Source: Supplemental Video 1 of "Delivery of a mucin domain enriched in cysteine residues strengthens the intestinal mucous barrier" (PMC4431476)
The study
The authors made transgenic (Tg) mice designed to secrete into the gut a string of 12 copies of a mucin CYS domain (from human MUC5B), and ask what this does to intestinal mucus and the gut barrier. The transgene is driven by the Tff3 promoter, chosen because TFF3 is cosecreted with the mucin MUC2 by intestinal goblet cells. One version of the product carries a GFP tag (line Tg222).

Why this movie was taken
It is part of the basic description of the mice. A flexible fibre-optic confocal probe (488 nm excitation) was passed intrarectally into anaesthetised mice. Green is fluorescence in the GFP channel; the line is not named for the movie, but presumably it is GFP-tagged Tg222. Three panels: left, wild-type (WT); middle, Tg, colorectal; right, Tg, colon. Each panel has its own clock, apparently seconds and hundredths, running about 10 s; the panels are not synchronised. Scale bars 50 µm. The circle is the probe's field of view.

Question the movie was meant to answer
What green fluorescence, if any, is seen in the live bowel of each genotype, and how is it distributed?

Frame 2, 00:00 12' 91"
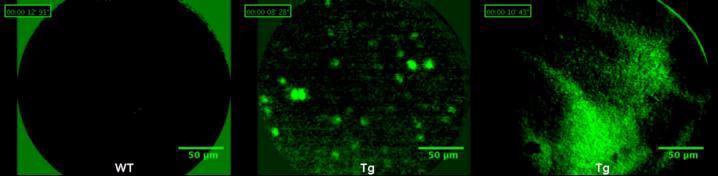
The colon is lined by an epithelium in which absorptive cells are interspersed with goblet cells. Goblet cells pack the mucin MUC2 into apical granules with TFF3 and release it, where it hydrates and expands into the mucus gel that keeps bacteria away from the epithelium. The Tff3 promoter should place the twelve-CYS-domain product in these same cells. CYS domains are thought to make weak, reversible contacts between mucins (PMC6861317), so the added molecule might alter the gel's mesh. The movie asks only where the GFP-tagged product, presumably that of Tg222, appears in living bowel.

The wild-type mucosa gives almost no signal. Native tissue therefore contributes little detectable autofluorescence at this setting, but display scaling probably differs, because the blank surround of the probe disc is shown at a different level in each panel. The transgenic colorectal mucosa shows scattered, discrete bodies, mostly about 5–10 µm across and some paired, a size and spacing that fit goblet cells filled with tagged product; cell identity is inferred, as no second marker is present. In the transgenic colon, GFP instead forms a diffuse, grainy cloud tens of micrometres wide, tapering into a strand with no cell outlines. This is probably product already secreted into mucus, though fluorescent luminal contents or out-of-focus epithelium could look similar. One frame cannot show secretion itself.

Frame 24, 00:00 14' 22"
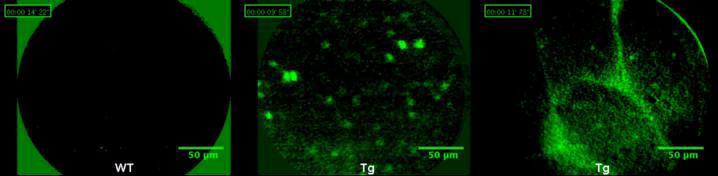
The two transgenic sites now differ in mechanical behaviour as well as appearance. In the colorectal mucosa, the GFP-filled bodies shift together by roughly 25 µm over 1.25 s, and their spacing changes by only a few percent. They therefore move as parts of one sheet, which supports cells anchored in epithelium over particles loose in the lumen; gut motion or probe slip probably moves the sheet. None visibly empties.

In the colon, the GFP material first bends and shifts, its strand swinging more upright. Within about half a second the dense cloud then gives way to strands around a dimmer, rounded area nearly 100 µm across. This is too fast for new synthesis: in mouse distal colon, newly made mucin is seen outside goblet cells only after about three hours (PMC3398881). Deformable mucus being dragged or draped over the mucosal surface is likely, but a jump to another focal plane or site could look the same, so dimming does not establish loss of product.

The wild-type mucosa remains dark except for a few specks near its margin. Some are 4–7 µm wide and bright, but all are gone within about a quarter of a second. Cell-like size in one image is therefore weak evidence for a labelled cell; the lasting pattern of the transgenic bodies is stronger.

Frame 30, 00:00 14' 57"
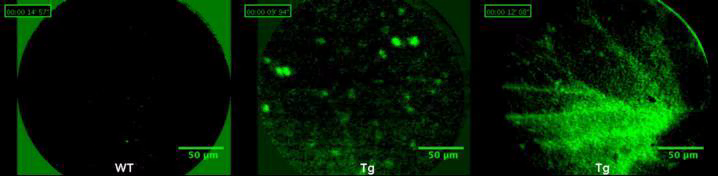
In the transgenic colon, the GFP-bearing material behaves like a soft, stringy sheet rather than a layer of fixed cells. Over about a quarter of a second, the strands around the dim area swing and shear while a denser band comes in beside them. Within the next 0.12 s, a bright fan of streaks converging toward one side replaces this arrangement. Secreted mucus pulled or gathered toward a point would probably align this way, because mucin gels stretch into strands under load. Mucosal folds pressed by the probe, or a jump to another site, remain possible. The rapid return of bright signal supports displacement or refocusing, not loss of product, as the cause of the earlier dimming; it is also too fast to reflect new synthesis.

The colorectal bodies drift together by roughly 7–10 µm, keeping their pairing and spacing with no visible emptying, as expected of product held in epithelial cells. The wild-type mucosa still shows only fleeting specks.

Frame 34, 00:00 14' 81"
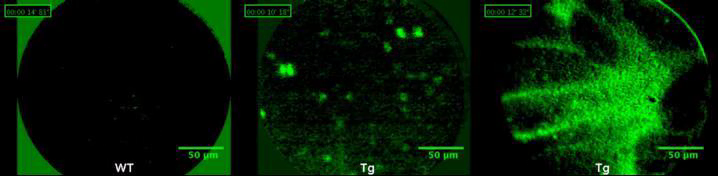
In the transgenic colon, the GFP-bearing material keeps its fan-like structure for about a quarter of a second while it deforms. Its streaks first appear to splay apart, then shift together by about 10 µm with their spacing roughly kept. The pointed side where they converged becomes a broad concave edge around a dark area. This continuity makes a fresh jump to another site unlikely over this interval and fits a cohesive mucus sheet sliding past or being pressed by the probe. A folded surface could deform similarly. The small dark spot stays fixed as the material moves, so it belongs to the probe and is not a pore in the mucus.

The colorectal bodies stay paired and filled, but upper and lower ones separate by roughly 15%, so the mucosa does not shift rigidly. It may be stretching, though movement during scanning could distort spacing too. The wild-type mucosa shows one brighter speck that soon vanishes, unlike persistent labelled cells.

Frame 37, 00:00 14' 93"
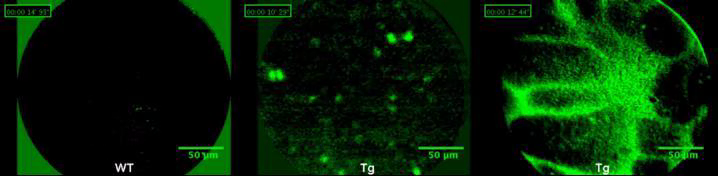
In the transgenic colon, the GFP-bearing material now forms a connected net around dark spaces. Over roughly 0.12 s, between successive probe images, the two long streaks come about a quarter closer and are joined by a dense bridge at the field margin, enclosing a pocket about 75 µm long. More strands outline rounded spaces where the broad dark area was. Secreted mucus lying in grooves between mucosal folds could make this pattern, with folds or luminal contents filling the gaps. The bridge may have slid or come into focus, since the streaks previously ran to the field edge; new secretion is not shown. This weakens my earlier reading of the fan as mucus pulled toward a point.

The colorectal bodies drift about 10 µm together, still filled, while upper ones move back toward the middle ones. That partly reverses the earlier separation, as expected of elastic tissue or scanning distortion. The wild-type mucosa still shows only changing specks.

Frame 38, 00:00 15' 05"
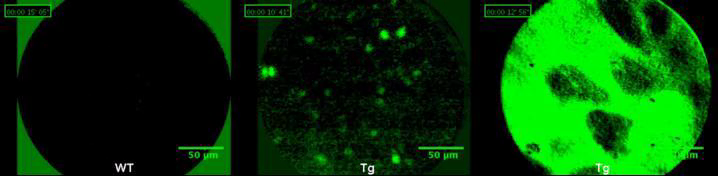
In the transgenic colon, the GFP-bearing material now appears as an almost continuous layer broken by dark islands about 45–75 µm long, where 0.12 s earlier it formed a strand-bordered net. Goblet cells could not make or release enough product to fill this field so quickly. Probably a thicker pool of secreted mucus slid or was pressed against the probe, with folds or luminal contents making the islands. A new focal plane or site is equally possible, since no island can be matched securely to the earlier pocket. The signal is saturated, so its strength cannot measure the amount of product.

In the colorectal mucosa, the filled bodies move the same way but unequally: the upper pairs by about 8 µm, the middle bodies by about 14 µm and the lower ones by over 25 µm. This gradient fits tissue shear or movement accelerating during the scan. The pairs stay together without visible emptying. The wild-type mucosa remains essentially dark.

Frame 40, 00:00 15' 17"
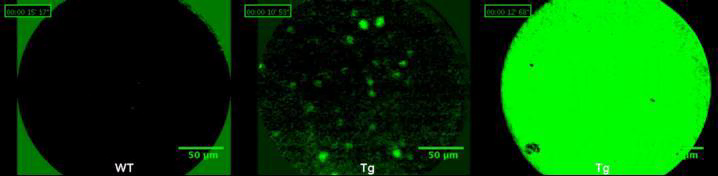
In the transgenic colon, GFP-bearing material now fills nearly the whole 230 µm field, and the dark islands between mucosal folds or contents are gone within 0.12 s. Goblet cells could not synthesise and spread product that fast. A thicker pool of secreted mucus was probably swept or pressed against the probe, although fluorescent luminal contents or a new site would look the same. Saturation could also hide folds beneath, so the mucus has not been shown to be a uniform layer.

In the colorectal mucosa, the gradient of movement has reversed: the upper filled bodies shift about 25 µm, the middle ones 13–19 µm and the lower ones only about 5 µm. If the probe scans downward, one brief jerk straddling two scans explains both gradients, so my earlier tissue-shear reading is weakened. The bright pair at the margin mostly slides out of view with its neighbours, so its disappearance is not secretion. Wild-type mucosa stays dark.

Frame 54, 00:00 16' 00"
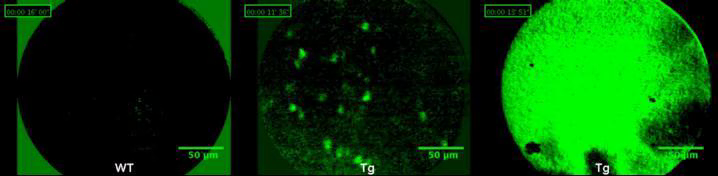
In the transgenic colon, the GFP-bearing material gives way gradually over about 0.85 s. Dark gaps enter from the lower margin and side, widening to tens of micrometres, while nearby saturated material becomes grainy. A thick pool of secreted mucus sliding off or thinning beneath the probe would probably do this, as would a tilt out of focus. One side margin darkens and then partly refills, which favours displacement over loss of product. The earlier full field therefore looks like a local thick patch and not an even blanket.

The colorectal bodies slide about 140 µm together, fastest midway at over 200 µm/s. Trackable neighbours keep their spacing within a few percent as one group leaves view and another enters. That strengthens the case for cells held in one epithelial sheet, and suggests that the earlier unequal shifts were mostly scanning distortion. No tracked body visibly empties. Wild-type mucosa shows only a faint scatter of changing specks.

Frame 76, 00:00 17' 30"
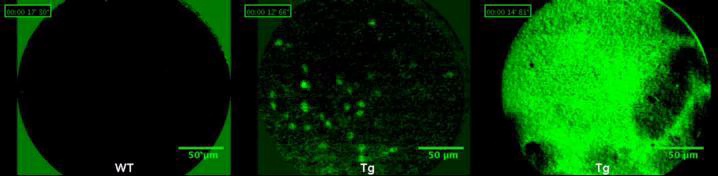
In the transgenic colon, the GFP-bearing material closes over its gaps and then reopens. Over about 0.6 s, the lower gaps slide toward the side margin and mostly leave view, so the field refills. A dark margin there slowly widens, then within the last 0.24 s a gap over 100 µm long reaches roughly 30 µm further inward, bordered by a thin strand, as the saturated centre turns grainy. Reversal within 1.3 s points to soft mucus shifting or tilting under the probe, not to secretion and loss. The strand recalls the earlier net, perhaps mucus lying along a fold, but a change of focus could also expose it. A small bright body about 6 µm wide appears inside the gap and seems to move inward with its edge, so the gap may show tissue or trapped particles beneath the mucus rather than empty fluid.

The colorectal mucosa drifts on, bringing another cluster into view, then nearly stops for 0.5 s. Its filled bodies hold position and show no clear emptying, a better test than during drift, though too brief to exclude slow secretion. Their neighbouring area is nearly empty, so labelled cells are patchy or partly out of focus. The wild-type mucosa stays dark.

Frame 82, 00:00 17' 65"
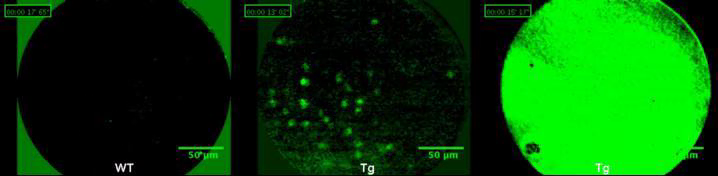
In the transgenic colon, the GFP-bearing material closes its large gap in two phases. Over about 0.24 s the bordering strand swings roughly 30 µm inward and merges with the main mass. That sideways travel favours soft mucus sliding or being pressed together over a pure change of focus. Within the next 0.12 s nearly the whole field saturates, including grainy regions far from the gap. No wave of material could be followed there, so a thicker pool probably came into contact or focus all at once, though a change in gain could do the same; synthesis could not. Two dark spots, one about 15 µm wide near the margin, stay fixed while the strand moves, so they probably sit on the probe and are not pores.

The colorectal epithelium remains nearly still: its filled bodies drift only about 3–4 µm together and none clearly empties, extending the earlier quiet spell to almost a second. The wild-type mucosa shows only changing specks.

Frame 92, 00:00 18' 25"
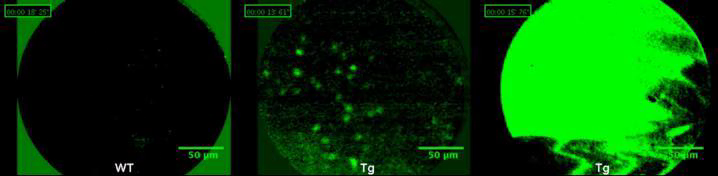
In the transgenic colon, the GFP-bearing mass fills the field for about 0.12 s, then opens again from its lower and side margins. A grainy hole about 20 µm wide appears first. Strands around dark pockets then form along one lower margin and fill in within 0.12 s as a slit opens on the other. Such rapid relocation fits soft mucus sliding or lifting unevenly from the probe, although focus shifts could contribute; secretion or degradation could not act so fast. The final zigzag borders and straight cut-off are probably real edges distorted by jerking during a scan, so their shapes should not be read as anatomy. The larger dark spot near the margin, fixed in place since the recording began, is overwhelmed when saturated signal floods that area. Its brief disappearance therefore reflects brightness there, and it remains best explained as a blemish on the probe.

The colorectal epithelium resumes drifting, carrying its filled bodies about 35–40 µm together at a fairly steady pace. Their pattern persists and none clearly empties, again favouring anchored cells. Wild-type mucosa shows only changing specks.

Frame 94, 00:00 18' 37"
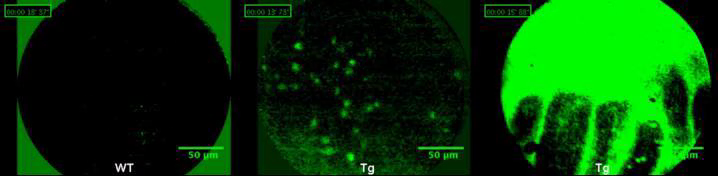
In the transgenic colon, the GFP-bearing material now resolves into a row of smooth, roughly parallel strands. Within 0.12 s they border round-ended spaces about 30–45 µm wide and up to 90 µm long, while part of the side margin refills. Secreted mucus lying in grooves between mucosal folds would probably look like this. Fingers of fluid or air pushing into mucus as the probe lifts are an alternative, and motion during a scan may have lengthened the pattern. Most spaces hold faint grainy signal, and one contains a close pair of bright bodies, each about 5 µm wide, so they are not all empty. The bodies could be labelled goblet cells in the tissue between strands, or particles caught in a thin film. The strands lie where the zigzags were, as expected if real strands had been bent by scan motion. One strand is interrupted by the fixed dark spot near the margin, so the gap is not broken mucus.

The colorectal bodies drift about 6 µm together, none clearly emptying. Wild-type mucosa stays dark apart from changing specks.

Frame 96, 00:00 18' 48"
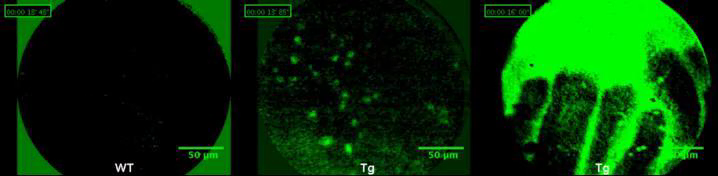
In the transgenic colon, the GFP-bearing strands and the spaces between them now slide largely as one unit. Each space can be matched to its earlier self, and their rounded ends advance about 17–24 µm into the saturated mass, roughly along the strands, within 0.12 s. The close pair of small bright bodies inside one space keeps its form and advances about 12–14 µm the same way. Bodies and borders thus travel together but not equally, as expected of tissue and mucus carried by gut or probe movement with some shear, though motion during the scan could add to the difference. Fluid fingers pushing into mucus could also lengthen this way, but would not readily account for the matched pair. The side space widens from about 29 to 42 µm as its strand bows outward, so the material also deforms. The fixed dark spot stays put while the strand slides past it, confirming that the strand is not broken there.

The colorectal bodies drift together by 7–10 µm. One of a lower pair fades, but a single noisy image cannot distinguish defocus from emptying. Wild-type mucosa stays dark.

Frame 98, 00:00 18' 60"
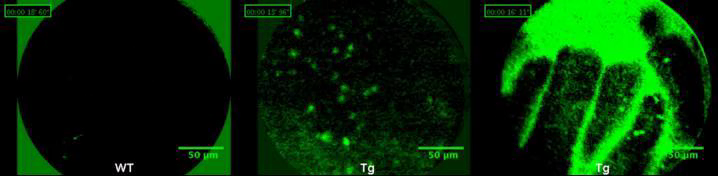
In the transgenic colon, the GFP-bearing strands and the spaces they border slide on together, with the rounded ends moving another 22–26 µm in 0.12 s. Small bright bodies about 5 µm wide inside two of the spaces travel 17–21 µm the same way, so the spaces are not simply empty. They probably contain mucosal folds, whose bodies could be labelled goblet cells, although product particles in a thin film would also fit. Two strands now meet, closing one space into a pocket about 100 µm long. Their junction probably lay just beyond the field before, and a space closed at both ends makes invading fluid fingers less likely. A new dark gap about 20 µm wide opens in the saturated mass where it had been grainy, as expected if overlying mucus thinned or lifted; refocusing could look similar.

The colorectal bodies drift together by 5–9 µm without clear emptying. Wild-type specks again fail to persist.

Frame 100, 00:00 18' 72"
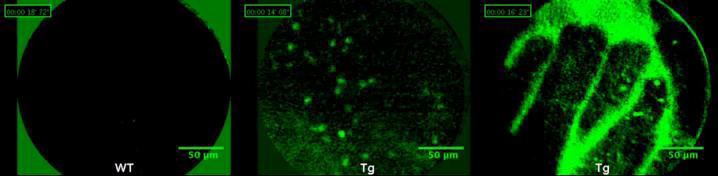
In the transgenic colon, the mucosa seems to carry its GFP-bearing strands along with the tissue between them. Within 0.12 s the rounded ends advance another 24–26 µm, and small bodies in the neighbouring spaces move 17–25 µm the same way. Two bodies now look rounder and clearer, about 8 µm across, like the filled colorectal cells. This strengthens the reading of labelled goblet cells in mucosal folds, with secreted mucus in the grooves, though particles trapped in mucus remain possible. The pocket shortens by roughly 10–15%, perhaps from compression or scan motion.

The thick mass loses saturation toward one side, and the strip between the recent gap and the side space disappears, merging them. Movement alone should have left part of that strip in view, so overlying mucus probably thinned, lifted or left focus.

The colorectal bodies drift together by 6–9 µm; none clearly empties. Wild-type specks again do not persist.

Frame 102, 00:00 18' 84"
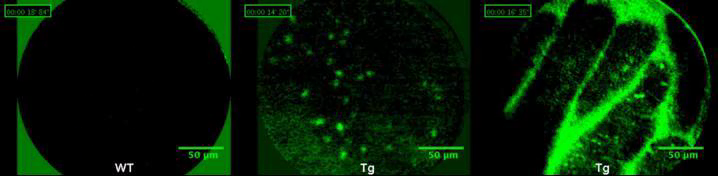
In the transgenic colon, the mucosa keeps carrying its GFP-bearing strands and the tissue between them, at a nearly steady 200 µm/s. Within 0.12 s the rounded ends advance 23–26 µm and the labelled bodies 18–22 µm. Upper parts veer sideways one way and the strand junction the other, so the pattern leans over. The closed pocket is slightly longer, reversing its recent shortening. Elastic shear or movement during the scan could do this, so I no longer favour lasting compression.

The thick mass mostly slides out of view, but an arched strand still inside the field also fades, suggesting its mucus lifted, thinned or left focus. A new curved strand closes the side space and caps another rounded space, as expected if mucus-lined grooves repeat between mucosal folds. Several bodies look dimmer, but this cannot separate defocus from secretion.

The colorectal bodies drift 7–9 µm together, none clearly emptying. Wild-type mucosa stays dark.

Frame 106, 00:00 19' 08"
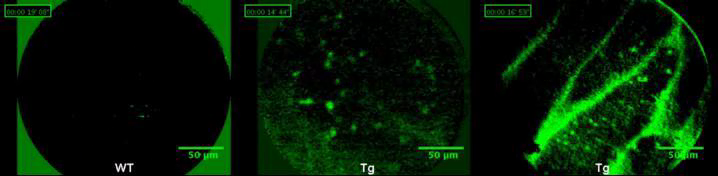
In the transgenic colon, the mucosa brakes: bodies that had been moving about 20 µm per 0.12 s now advance roughly 13 µm, then 6–9 µm, in two successive probe images. Gut or probe motion is therefore easing. Two well-separated groups of bodies keep their spacing within about 5%, as expected of goblet cells held in one epithelium. The GFP-bearing borders change more: the strands narrow and lose saturation, and their lower fork shifts about 10 µm sideways while neighbouring bodies hardly follow. Mucus in the grooves is probably thinning or being drawn out as the folds relax, though a slightly different optical plane would also move the apparent borders while leaving the bodies visible. Secretion is not needed to explain it.

The colorectal bodies drift faster, about 20–26 µm together overall. One draws out into a short streak, probably by movement during the scan, and none clearly empties. Wild-type mucosa shows a few brighter specks in the last image only, unlike the persistent labelled cells.

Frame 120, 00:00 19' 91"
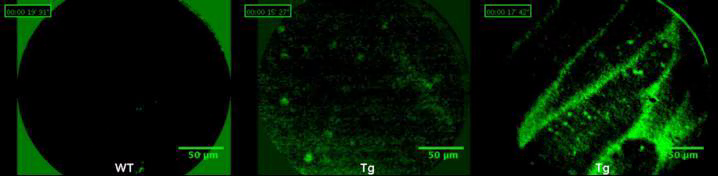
In the transgenic colon, the mucosa almost stops: labelled bodies shift only about 7–10 µm in 0.83 s. The GFP-bearing strands continue to change. Their junction travels roughly twice as far as the bodies and turns from saturated to grainy, while the outermost strand nearly fades out. Meanwhile a row of bodies beside a strand becomes sharper, with dark surroundings, as expected of filled goblet cells among unlabelled absorptive cells. Overlying mucus probably thins or spreads along the grooves, though a focal shift toward the epithelium would look similar. Uniform bleaching fits poorly because the bodies persist; none visibly releases product.

The colorectal epithelium slides about 100 µm, its bodies keeping their spacing within a few percent. A faint grainy band moves broadly with them, perhaps thin mucus or defocused cells.

In wild-type mucosa, one small marginal speck now persists for about 0.7 s, so not every signal there is flicker. It could be autofluorescent debris, but it lacks the distributed pattern of labelled cells.

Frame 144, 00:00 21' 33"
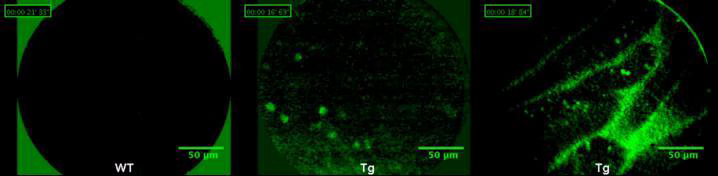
In the transgenic colon, the mucosa deforms unevenly. A bright pair of bodies drifts about 13 µm and nearly stops after the first second, while a body in the lower rounded space moves about 34 µm the same way and continues longer. Neighbouring folds probably slide or shear against one another, although uneven probe contact could do this too. The GFP-bearing strands thin further and their junction slips past the field edge, so the pocket's open end need not mean torn mucus. Lower down, one grainy arm becomes dense, forming a sharper Y. Mucus probably collects where grooves meet; refocusing could also contribute, and release from the bodies is not seen.

The colorectal epithelium travels about 50 µm, quickly at first and then along a curved path, bringing filled bodies back from the margin. Their spacing changes by less than about 10%, and none clearly empties. The wild-type marginal speck stays put while fading, then brightens for one image among several new specks along the same margin, and all are gone 0.12 s later. With no transgene to label cells, this is probably autofluorescent debris reaching the probe.

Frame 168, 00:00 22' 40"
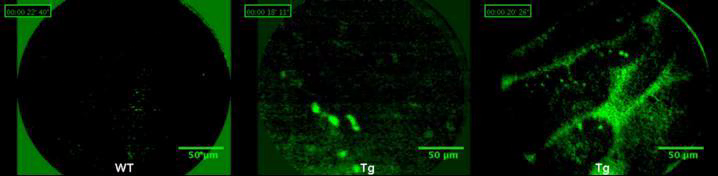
In the wild-type bowel, strongly fluorescent material crosses the view, so brightness alone does not prove tagged product. A ragged, saturated piece enters at one margin and 0.12 s later fills a patch about 110 µm across, with a separate lump about 25 µm wide. In the next image only small pieces remain, nearer the opposite margin, and a last sliver leaves there about 0.35 s after the first entry. Such travel marks loose material, not mucosa flashing into focus. Without a transgene it is probably autofluorescent luminal contents; similar probe imaging of wild-type and transgenic mice met autofluorescence from hair and possibly cellulose debris (PMC5353722). My early statement that wild-type autofluorescence is slight holds for mucosa only, and the shapeless saturated mass in the transgenic colon is now less securely mucus. The later wild-type specks include a held final image, so their persistence means little.

The colorectal epithelium slides about 95 µm, bringing in much brighter bodies that keep their arrangement and elongated shapes; probably fuller or better-focused goblet cells, none clearly emptying.

In the transgenic colon, the mucosa rests for about 0.7 s, then carries a paired body nearly 20 µm. The dense wedge beside the Y thins into a strand with a grainy surround, as mucus spreading or leaving focus would.

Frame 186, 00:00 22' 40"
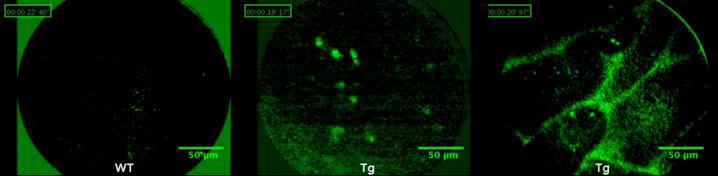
In the transgenic colon, the mucosa carries in a second junction of GFP-bearing borders, linked to the first by a thin strand. Together they almost enclose a rounded space about 50 µm across with labelled bodies inside, and outline a larger grainy one beside it. Rounded spaces that repeat side by side suit crypt units, whose openings form a honeycomb-like array in mouse colon, as its mucosal capillaries show (PMC10272736). The "folds" of my earlier notes may therefore be these units, with mucus in the furrows between them. The tissue moves about 12–17 µm and bodies stay with it, while the first junction thins, probably as mucus spreads or leaves focus. Both this view and the wild-type view then hold a final image, so their stillness is not tissue rest.

The colorectal epithelium slides about 75 µm in 1.06 s, slowing from near 85 to 50 µm/s. The three brightest bodies keep their arrangement but dim together without visible plumes, which suggests a shared loss of focus more than secretion. More bodies and a grainy haze, perhaps thin mucus or defocused cells, enter behind them.

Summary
Goblet cells package mucins with TFF3 and secrete them into the mucus gel. The Tff3-driven, GFP-tagged product should follow this route. Times are on the wild-type panel's clock.

In the colorectal mucosa, discrete filled bodies persist throughout, sliding together with their spacing mostly kept (about 140 µm near 15.2–16.0 s), as expected of goblet cells anchored in epithelium. None visibly empties.

In the transgenic colon, GFP-bearing material goes from a diffuse cloud (12.91 s) to a layer with dark islands (15.05 s), then a saturated mass that opens and refills (15.2–18.3 s). Strands then border rounded territories containing small bodies (18.4 s to the end), all moving together at about 200 µm/s before slowing near 19 s. These changes are too fast for synthesis, which takes about three hours to deliver new mucin outside mouse colonic goblet cells (PMC3398881). They probably reflect mucus and mucosa shifting under the probe, or refocusing.

Wild-type mucosa stays dark apart from brief specks, until a bright ragged mass, probably luminal contents, crosses from one margin to the opposite one within about 0.35 s (21.45–21.80 s).

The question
The movie answers partly. It clearly shows that wild-type mucosa gives almost no signal (12.91, 15.05, 18.84 s), whereas both transgenic views fluoresce. In the colorectal mucosa the signal is scattered in cell-sized bodies (all frames shown). In the colon it is mainly extracellular-looking: cloud, mass, then a network around rounded territories with a few bodies inside (18.84, 22.40 s). This fits product in goblet cells and in secreted mucus. Cell identity, mucus identity and secretion are not shown, however. The study's other video shows similar rounded bodies in transgenic gallbladder, so this shape is not specific to intestinal goblet cells. The late wild-type mass warns that shapeless brightness can be autofluorescent contents, as reported with similar probes (PMC5353722); a few wild-type specks are even cell-sized, though none forms a lasting pattern. Display scaling probably differs between panels, saturation prevents comparing amounts, and the legend mentions only one wild-type and one transgenic mouse.

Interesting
1. Colonic signal forms a network around rounded territories, some about 50 µm across (18.84, 22.40 s). Tagged mucus may collect in furrows between crypt units. I am moderately sure of the pattern, less sure of the cause. Staining MUC2, GFP and epithelial borders in mucus-preserving fixed tissue would test it.

2. Bodies dominate the colorectal view and network material the colonic view. This could reflect regional differences in storage and release, or just focal depth and mucus left by the probe. My confidence is low. Depth stacks at matched sites in several mice, before and after gentle rinsing, would separate these.

3. Colonic borders thin and fade while neighbouring bodies persist (about 19–21 s). Mucus may spread or be drawn out along furrows independently of the cells, but refocusing is a serious alternative. My confidence is low to moderate. Tracking beads in mucus alongside a membrane dye, with the probe held still, would test it; comparing tagged with untagged mucus could reveal any effect of the CYS domains.

